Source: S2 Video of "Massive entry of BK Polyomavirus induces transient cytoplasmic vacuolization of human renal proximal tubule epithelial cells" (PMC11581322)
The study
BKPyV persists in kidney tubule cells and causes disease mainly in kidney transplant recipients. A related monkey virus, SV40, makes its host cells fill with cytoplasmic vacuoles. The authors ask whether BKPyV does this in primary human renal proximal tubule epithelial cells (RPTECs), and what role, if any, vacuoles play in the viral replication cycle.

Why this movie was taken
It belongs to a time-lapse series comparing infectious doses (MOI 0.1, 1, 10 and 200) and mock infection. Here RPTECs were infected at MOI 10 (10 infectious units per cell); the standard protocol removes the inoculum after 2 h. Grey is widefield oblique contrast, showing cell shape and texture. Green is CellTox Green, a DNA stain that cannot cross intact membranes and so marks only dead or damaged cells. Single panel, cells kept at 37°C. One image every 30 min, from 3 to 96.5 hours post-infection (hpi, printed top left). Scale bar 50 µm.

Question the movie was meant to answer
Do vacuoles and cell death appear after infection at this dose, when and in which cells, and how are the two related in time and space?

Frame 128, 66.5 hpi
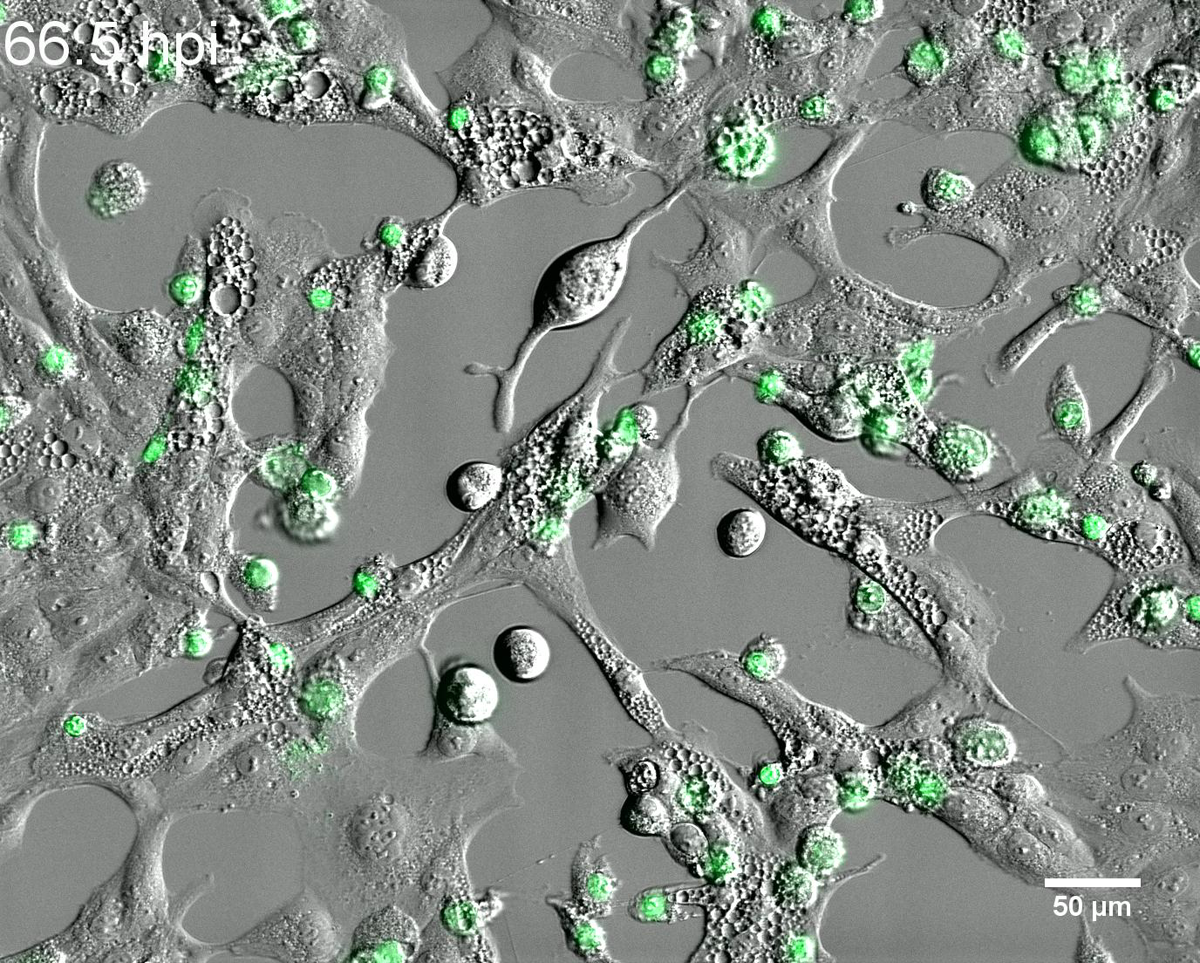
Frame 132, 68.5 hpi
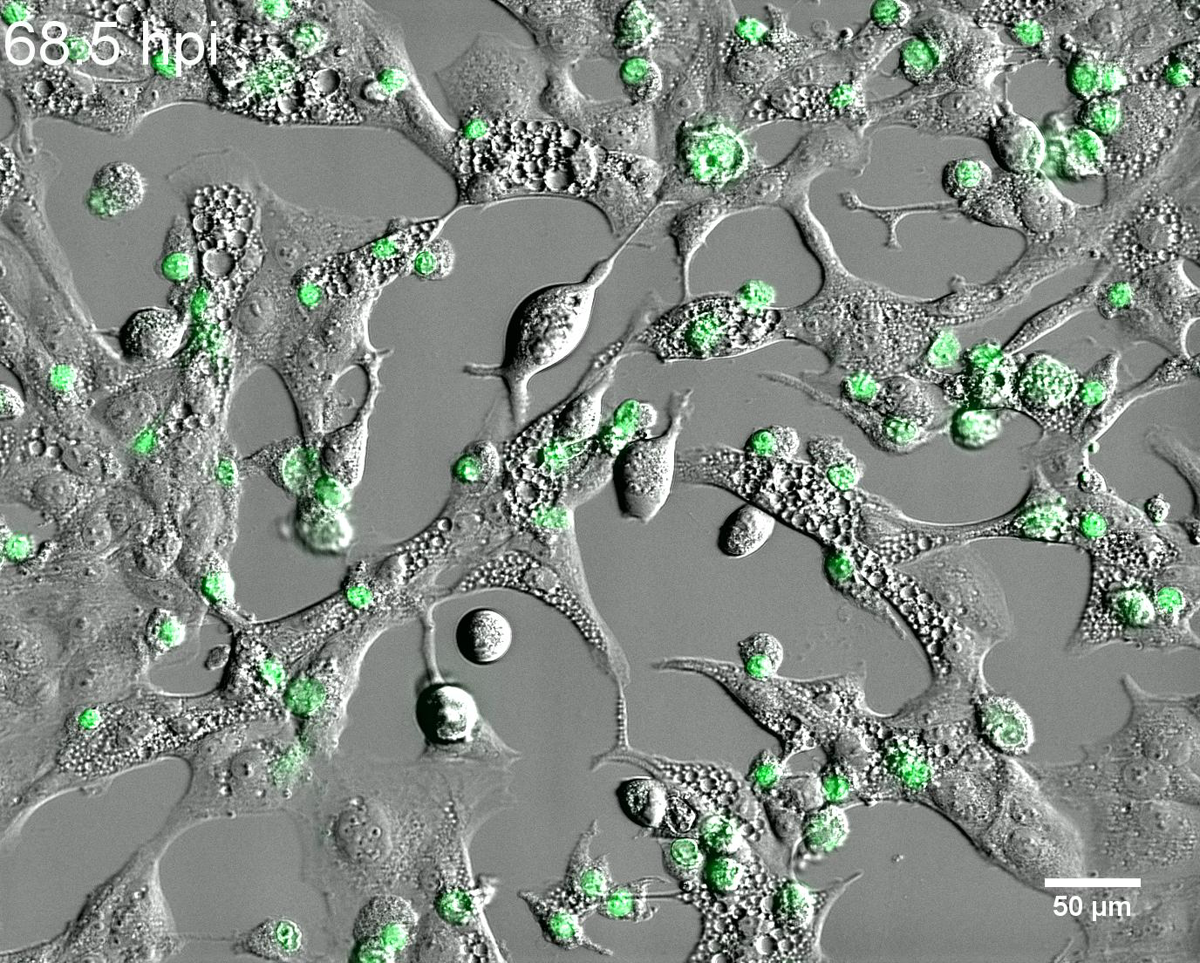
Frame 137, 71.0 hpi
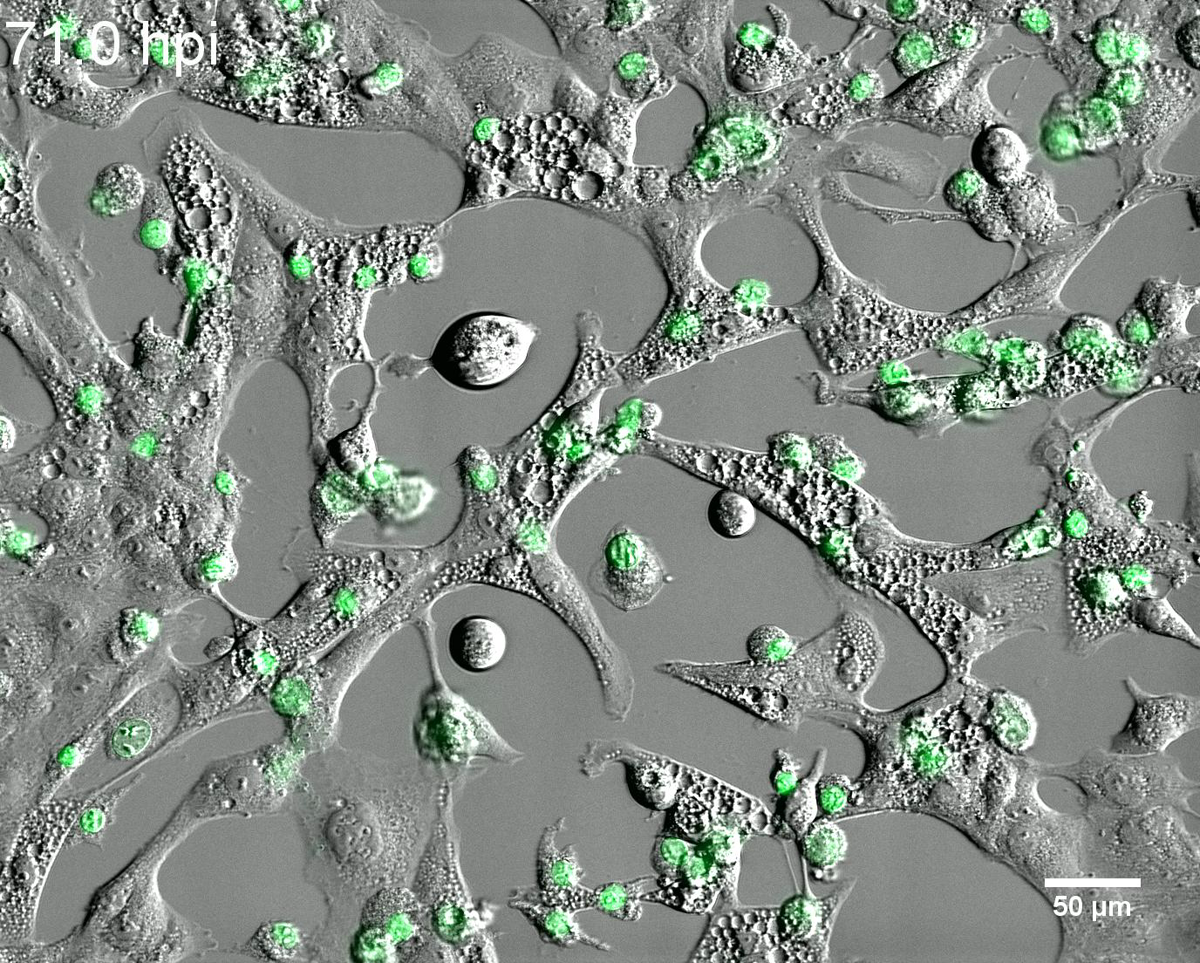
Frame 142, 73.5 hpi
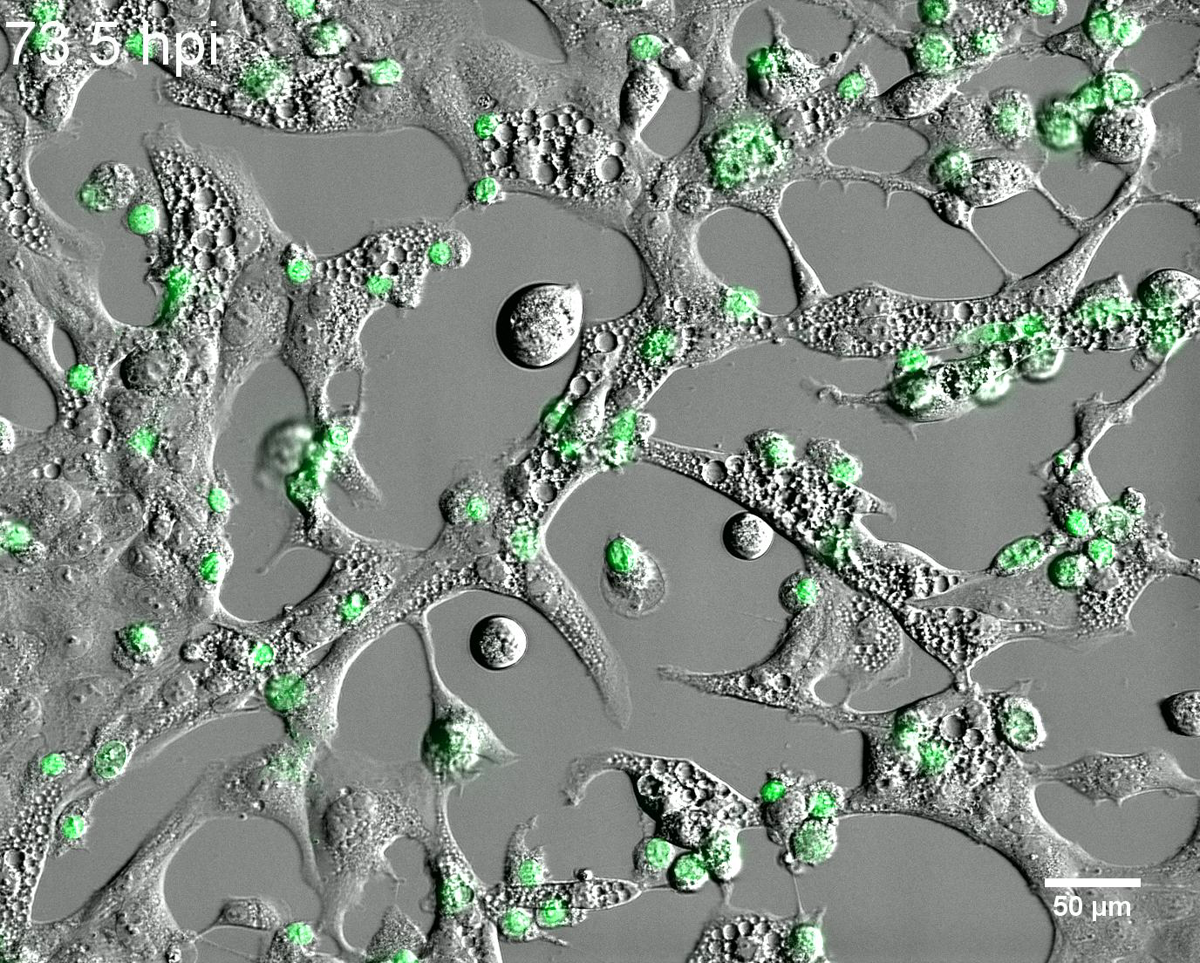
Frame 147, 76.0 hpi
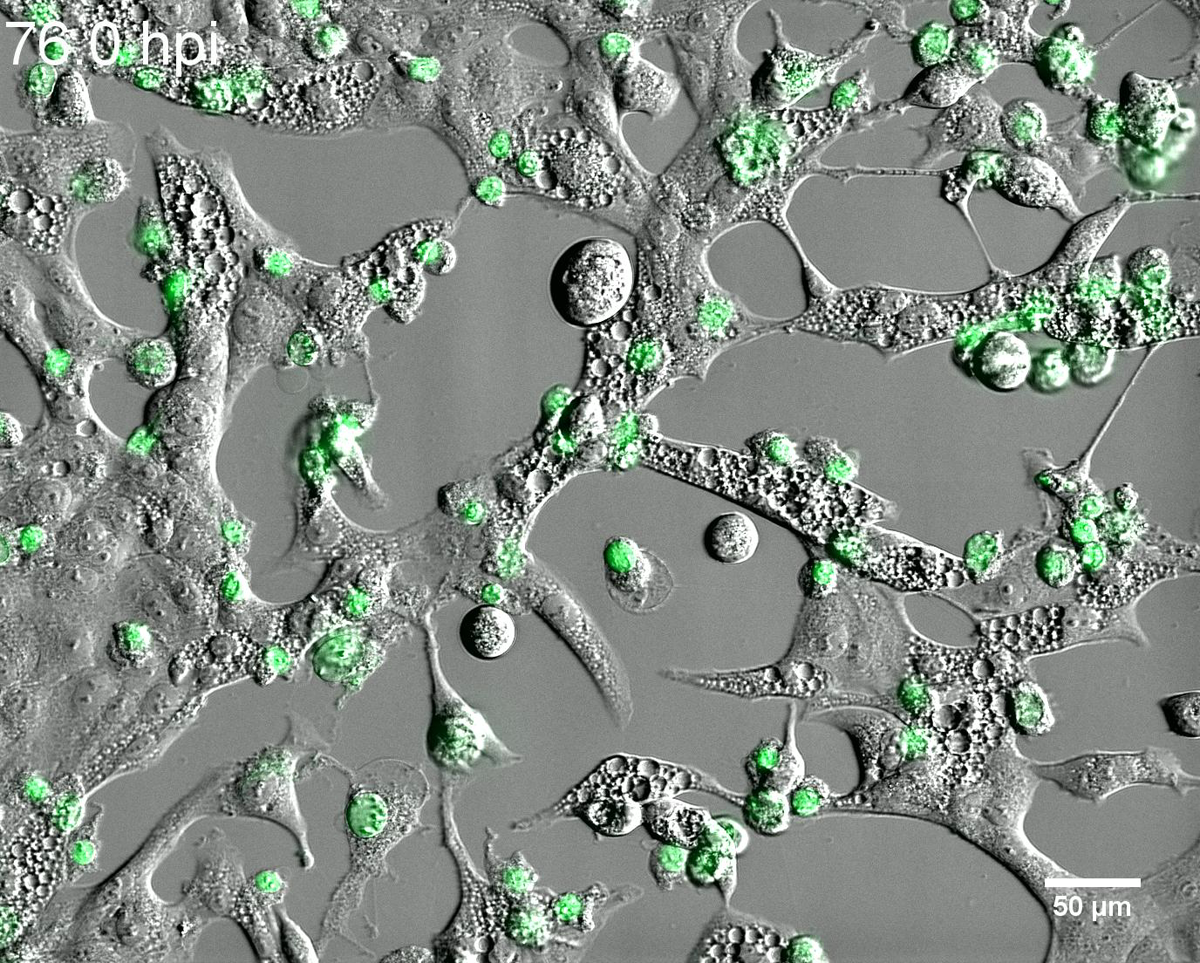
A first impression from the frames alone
A vesicle-lined arm becomes smooth while excluding CellTox Green: possible vacuole clearance in a surviving cell. Seen: at 66.5-71 hpi rows of vesicles line this arm. They look finer at 76-79 hpi. From about 82 hpi to the end the same blunt arm looks nearly smooth and shows no dye-filled nucleus of its own. The earlier notes' case of finer vacuoles was followed by death; this arm stays in place for about 15 h after smoothing. Inference: vacuoles may be resolved (fluid efflux, fission, exocytosis) or moved into the cell body, so foam would be a passing response and not a terminal lesion.

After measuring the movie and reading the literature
"Clearing" arm is two cells; foamy one died
The arm that seemed to lose its virus-induced vacuoles and survive is two cells in turn: the one foamy cell crawled away and died at 75 h, while the one cell left in its place had only small vesicles that faded somewhat.

Against the note first: the claim needs one cell to keep its identity, lose its foam and stay alive. Identity failed. In 0 of 1 foamy cells did foam clear before death.

The note describes one arm, lined with vesicles at 66.5-71 hpi and smooth by about 82 hpi. Frame by frame it is two cells. At 66.5-68 hpi the bridge across the gap is a foamy, nucleated cell (A). By 69.5 hpi its nucleus and rows of vacuoles have moved up-left into the central band and its beaded tail has been pulled in. A second, much smoother cell (B) is left with its blunt end in the gap, and for several hours both nuclei are visible side by side. This meets the reader's own refutation conditions.

A was still full of vacuoles at 74.5 hpi with a dye-free nucleus; at 75.0 hpi its nucleus was CellTox-positive (green excess 2.9 to 63) and surrounding texture had halved. It had begun to foam at about 62-63 hpi, so this is one case of death with vacuoles still present.

A smaller part stands, in one cell. B's fine texture rose from 16.0 to 19.8 at 72.5-77.5 hpi, fell to 14.0 at 79.5-85 hpi and returned to 16.5; A's foam scored 24-32. The fall held in 13 of 13 strip placements at fine scales but in only 5 of 13 at a coarser scale, where mean texture did not fall. The tip edge stayed sharp and another foamy cell kept its contrast, so defocus is unlikely. B also became a narrower, more shaded rod, so subsidence and reduced visibility are about equally likely and cannot be separated without 3D. B's nucleus excluded dye to 83.5 hpi and the distal arm to the end, but debris then hides the nucleus. Survival for 15 h after smoothing is plausible, not shown.

The idea is already in the source paper. It says late-wave vacuolization seems transient, citing two S8B examples, and that some vacuolated cells died before reversal; I could not view S8. Fig 1B and S4 show earlier vacuoles gone later. Transient vacuoles are also described for SV40. In the other movies I tracked no late clearance: S1 shows a population-level decline that later rises, and one S3 patch stays foamy for 30 h.

Conclusion: a cell-identity error in still frames, plus a weak, ambiguous fading of fine vesicles in one cell. No route such as efflux, fission or exocytosis can be read from it.

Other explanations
1. One foamy cell cleared and survived (about 3%). For: same place, continuous outline at coarse sampling. Against: two nuclei, beads seen moving away, A's dye uptake at f145.
2. B's small vesicles truly subsided (about 45%, minor remaining event). For: fine-scale fall in 13 of 13 placements, tip edge stays sharp, nucleus dye-free to f162. Against: coarse-scale fall in only 5 of 13, rebound, 1 cell only.
3. B thickened so vesicles lost contrast (about 45%). For: narrower, more shaded rod from 82 hpi; shading also explains steady or rising coarse texture and a sharper edge. Against: fine granules still visible f160-188. Needs 3D.
4. Vesicles moved within B to the nuclear side (about 5-10%, may coexist). Ring texture 15.5 to about 22 over f152-160, then 17.8; overlying debris may contribute.
5. Dead but unstained fragment after about 86 hpi: not excluded, nucleus covered. Frame-to-frame correlation 0.66-0.85 in the arm against mostly 0.9 or more in one settled dead cell, but a second corpse also gave 0.69-0.97 and both start at 0.33-0.39, so this is weak evidence for life.

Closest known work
PMC11581322 (source, opened) is nearest: same virus, cells and dye; it states that late vacuoles can reverse and that some cells die first. Cell A is 1 example of the second outcome. Left as new: only the fate of these two particular cells.
PMC4807364 (opened by keyword): SV40; transient early vacuoles in primary monkey cells, small transient ones after VP1 pentamers, large ones lasting days after high-multiplicity infection. Same kind of reversibility, different virus and cells.
PMC7650553 (opened by keyword): SV40 late vacuoles grow by fusion, Rab5 to Lamp1; no reversal in the passages read.
PMC10803372 (abstract only): drug-induced endolysosomal vacuoles are reversible. PMC5342458 (abstract only): review.

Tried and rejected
Background boxes were contaminated by passing cells and are not used as a noise floor. Frames f166-170 excluded because a dead cell crosses the arm. Whole-field vacuole index not comparable between movies: S3 starts at 23% before visible foam, and mock rises to 21% by 39.5 hpi. Field drift or focus as cause rejected. Coarse-scale texture did not confirm B's smoothing. Decorrelation as a life test is weak.

